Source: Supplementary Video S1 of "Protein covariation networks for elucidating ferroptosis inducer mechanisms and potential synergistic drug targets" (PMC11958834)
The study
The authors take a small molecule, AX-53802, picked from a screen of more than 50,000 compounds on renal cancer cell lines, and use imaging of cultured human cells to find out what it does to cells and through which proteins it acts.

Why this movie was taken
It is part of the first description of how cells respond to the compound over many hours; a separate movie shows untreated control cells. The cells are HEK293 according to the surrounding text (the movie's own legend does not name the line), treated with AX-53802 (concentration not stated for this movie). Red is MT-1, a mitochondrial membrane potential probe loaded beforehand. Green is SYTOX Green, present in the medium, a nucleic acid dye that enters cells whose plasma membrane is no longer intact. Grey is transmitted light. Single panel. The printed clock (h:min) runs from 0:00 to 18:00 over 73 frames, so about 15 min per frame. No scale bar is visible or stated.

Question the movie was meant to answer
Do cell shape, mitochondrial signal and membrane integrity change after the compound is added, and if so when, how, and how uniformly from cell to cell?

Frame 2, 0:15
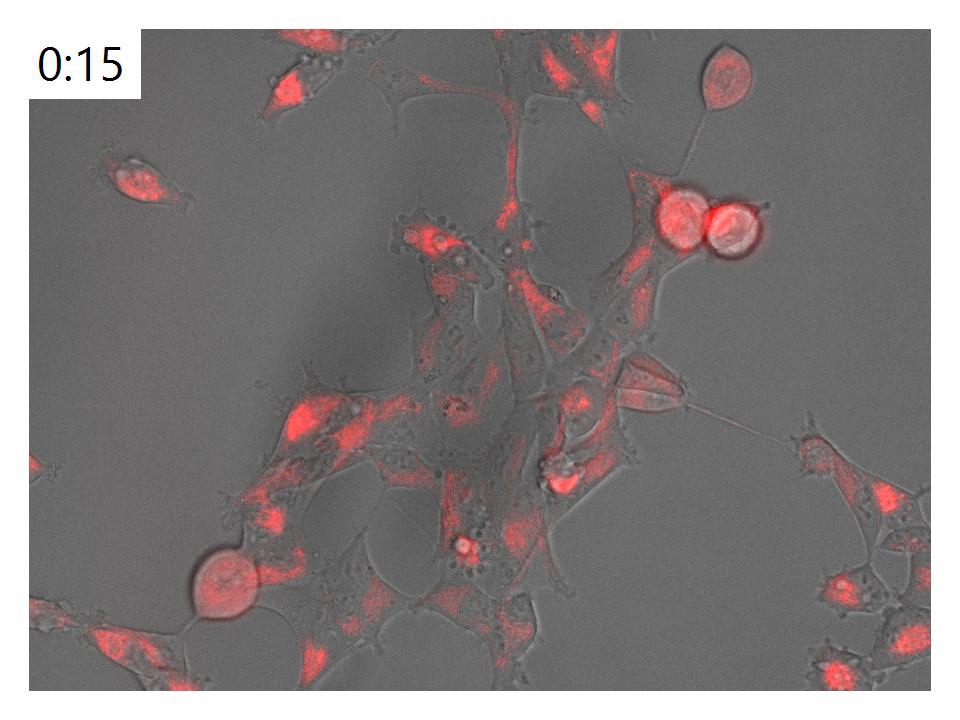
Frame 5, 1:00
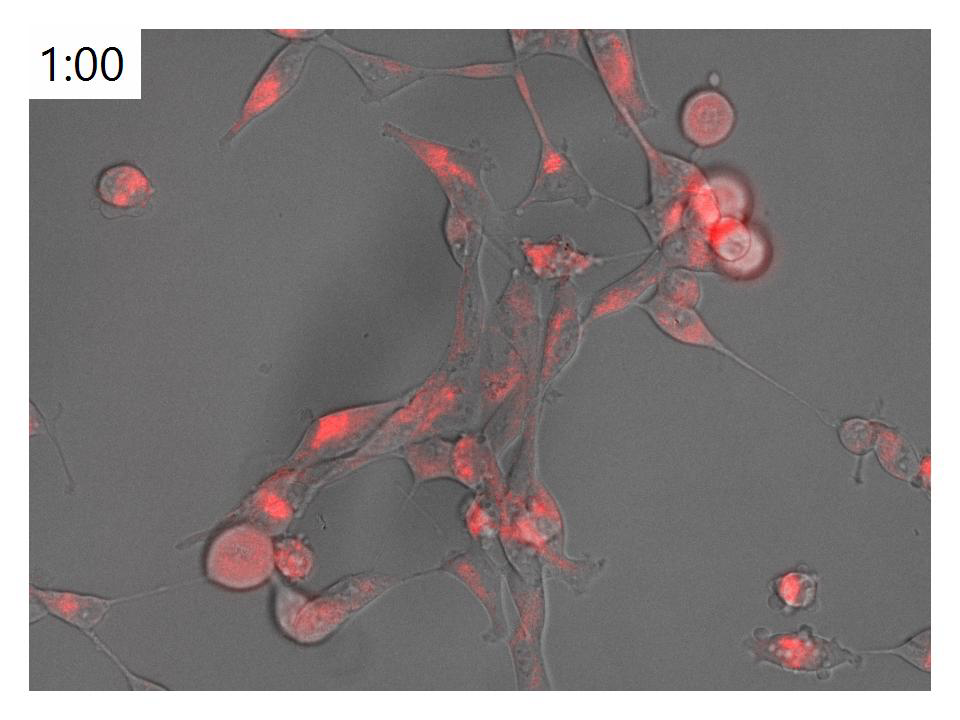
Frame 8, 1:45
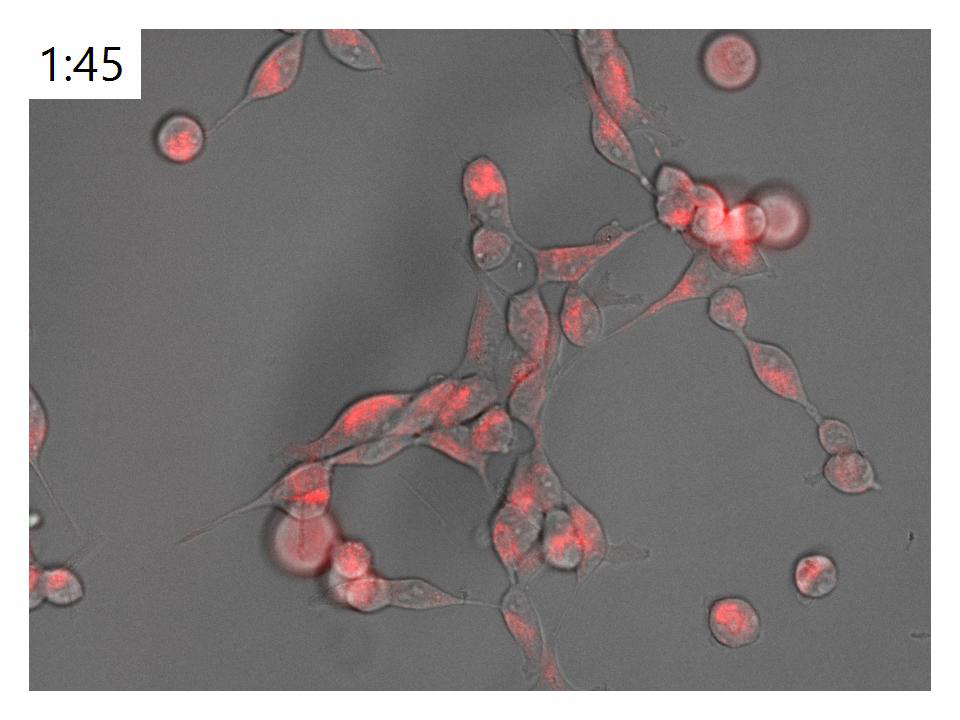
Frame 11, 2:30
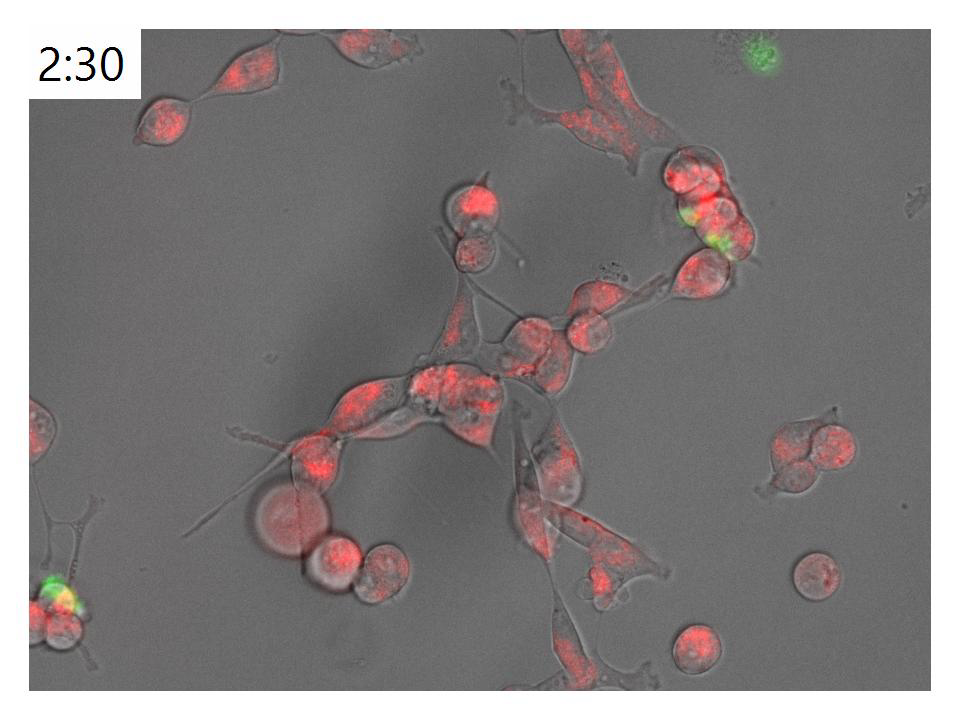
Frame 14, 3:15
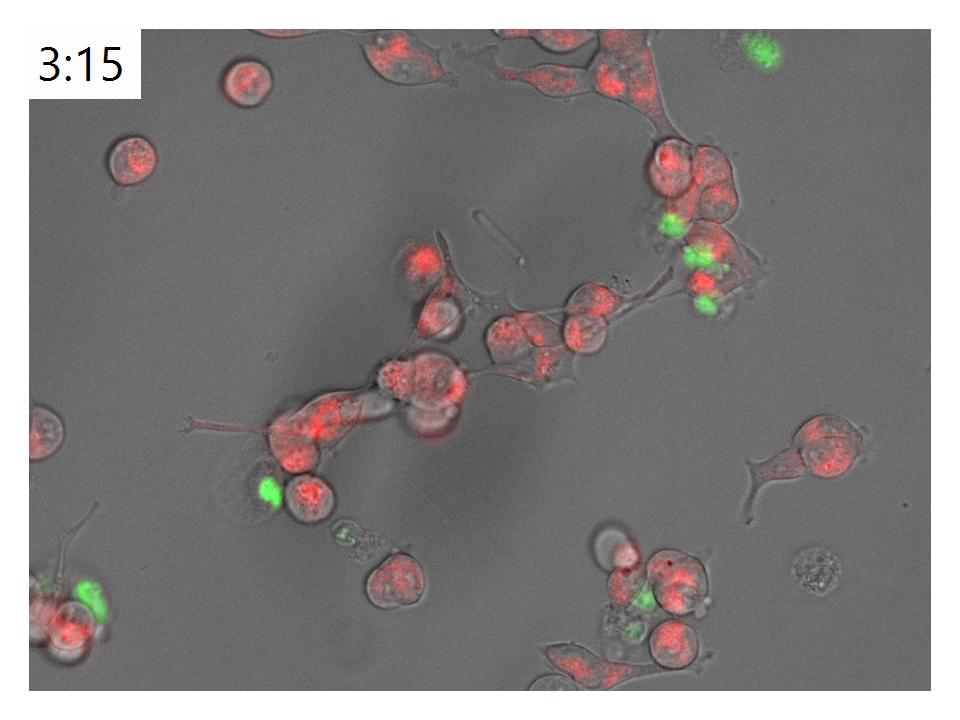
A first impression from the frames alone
Fast, near-population-wide contraction, then slow, scattered lysis: possibly two separate drug effects. Seen: spread cells retract and round in most of the field between about 0:30 and 1:45, all with MT-1 retained and SYTOX excluded. Deaths then spread over about 16 h, one or a few cells at a time, and survivors repeatedly re-extend. My notes record that control cells flattened over the first hours. Inference: early rounding may be a distinct, partly adapting effect on actomyosin or adhesion, rather than the first step of death. If rounding were simply the start of dying, its timing should predict death time, yet cells that rounded together died up to many hours apart. Established: rounding can also precede rupture in ferroptosis, so a shared cause remains possible.

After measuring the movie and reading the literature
Cells shrink back early, then die unevenly
In one movie, cells given a ferroptosis-inducing compound pull in during the first two hours while still intact and later burst at very different times; the source paper already reports this rounding and unsynchronised death, and the movie cannot show whether they are two separate drug effects.

The test that would separate two drug effects is missing: no experiment I found scores rounding at 1-2 h with ferrostatin-1 in these cells, and the movie contains no inhibitor, washout or adhesion label. The two-effects reading therefore stays untested.

What is seen, in one treated and one control field, is early retraction. Cell-covered area fell 13% by 1:45 while control rose 23%; across three thresholds the ranges are 8-14% and 14-26%. No SYTOX object was detected until 2:00, and none in control. Some results weaken the contrast: control did not start to spread until 0:45, dips below its starting area at 2:30 in the strict mask, shrinks late, and shows compact, partly blebbing cells at first. The earliest blebbing may be handling stress.

The reader's wording is too strong in two ways. Rounding by 1:45 was not counted as near-universal, and spindles remain. Deaths are front-loaded: bright green nuclei rise from none at 1:45 to 24 at 6:15, then change little, although ruptures continue near 16 h. These are not death counts, because ghosts stain late and cells cross the edges.

Four isolated cells could be followed. Two ruptured, 1.25 and 3 h after rounding; two rounded early, re-extended and were alive when last followed, at about 5:15 and 11:00. One survivor's rounding time is uncertain, since it was compact at the start, and the other's identity is less sure late on. The order mismatch is suggestive, but four cells cannot support a correlation, and a single cause with variable repair would look the same. That both ruptured cells rounded first fits the ordinary sequence.

The source paper already reports rounding, unsynchronised death and survivors, and relates rounding to a Fer1-sensitive fall in pFAK aggregates, although those curves overlap widely. Lipid oxidation is raised at 1 h and lowered by Fer1. Elsewhere, Fer-1 inhibited both rounding and membrane breakdown after RSL3 or erastin in other cells (PMC8167089), and another study places rounding before loss of integrity (PMC10987646). One upstream cause is favoured, by inference. A separate effect is possible, since GPX4 translocation is Fer1-insensitive. Figures 2 and 5, supplementary images and imaging Methods were not examined. Little is left as new: re-extension in a few cells of one movie.

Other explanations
(1) Separate Fer1-insensitive adhesion or actomyosin effect: about 10%. For: B and C (2 of 4) rounded early and re-extended; GPX4 translocation shows the compound has one Fer1-insensitive effect. Against: cells that ruptured rounded first (2 of 2); spread cells with Fer1 at 24 h (cannot exclude an early transient); one cause with variable repair predicts the same scatter. No adhesion or myosin read-out in the movie.
(2) Handling, temperature or dye stress: about 10%. For: compact cells and some blebs in control; control did not spread until 0:45. Against: control then spreads while treated cells shrink. It may explain much of the blebbing before 0:45.
(3) Segmentation, focus or field drift: about 5%. A focus change at frame 9, halos and edge traffic affect size; direction to 1:45 holds at three thresholds and by eye; no duplicated frames. One field per condition cannot exclude field choice.

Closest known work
Nearest: PMC11958834 (source, opened in part): same movie; reports rounding, unsynchronised death and survivors. PMC8167089 (opened, passages): single-cell timing of Ca2+, rounding and PI entry in NIH-3T3 with erastin or RSL3; Fer-1 inhibits rounding and breakdown. Same: rounding before or with lysis, heterogeneous timing. Differs: inducer, cell line; I did not read its lag values or anything on reversible rounding. PMC10987646 (opened, passages): orders lipid peroxidation, Ca2+ rise, rounding, loss of integrity; NINJ1 acts at lysis. PMC12727941 (listing only): nuclear F-actin in RSL3 ferroptosis. Left as new: only re-extension of 2 of 4 followed cells and one doublet, plus a rounding/death order mismatch in 4 cells.

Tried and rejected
First segmentation filled the whole frame, discarded; two later masks used. Automatic SYTOX linking gave 78 fragments, not usable as deaths. Per-cell correlation of rounding and lysis could not be run: clumping and edge traffic left 4 isolated cells, two of them still alive when last followed. Searches for an early adhesion effect in ferroptosis and for single-cell timing gave no direct match; ten searches were not exhausted, but calls were.

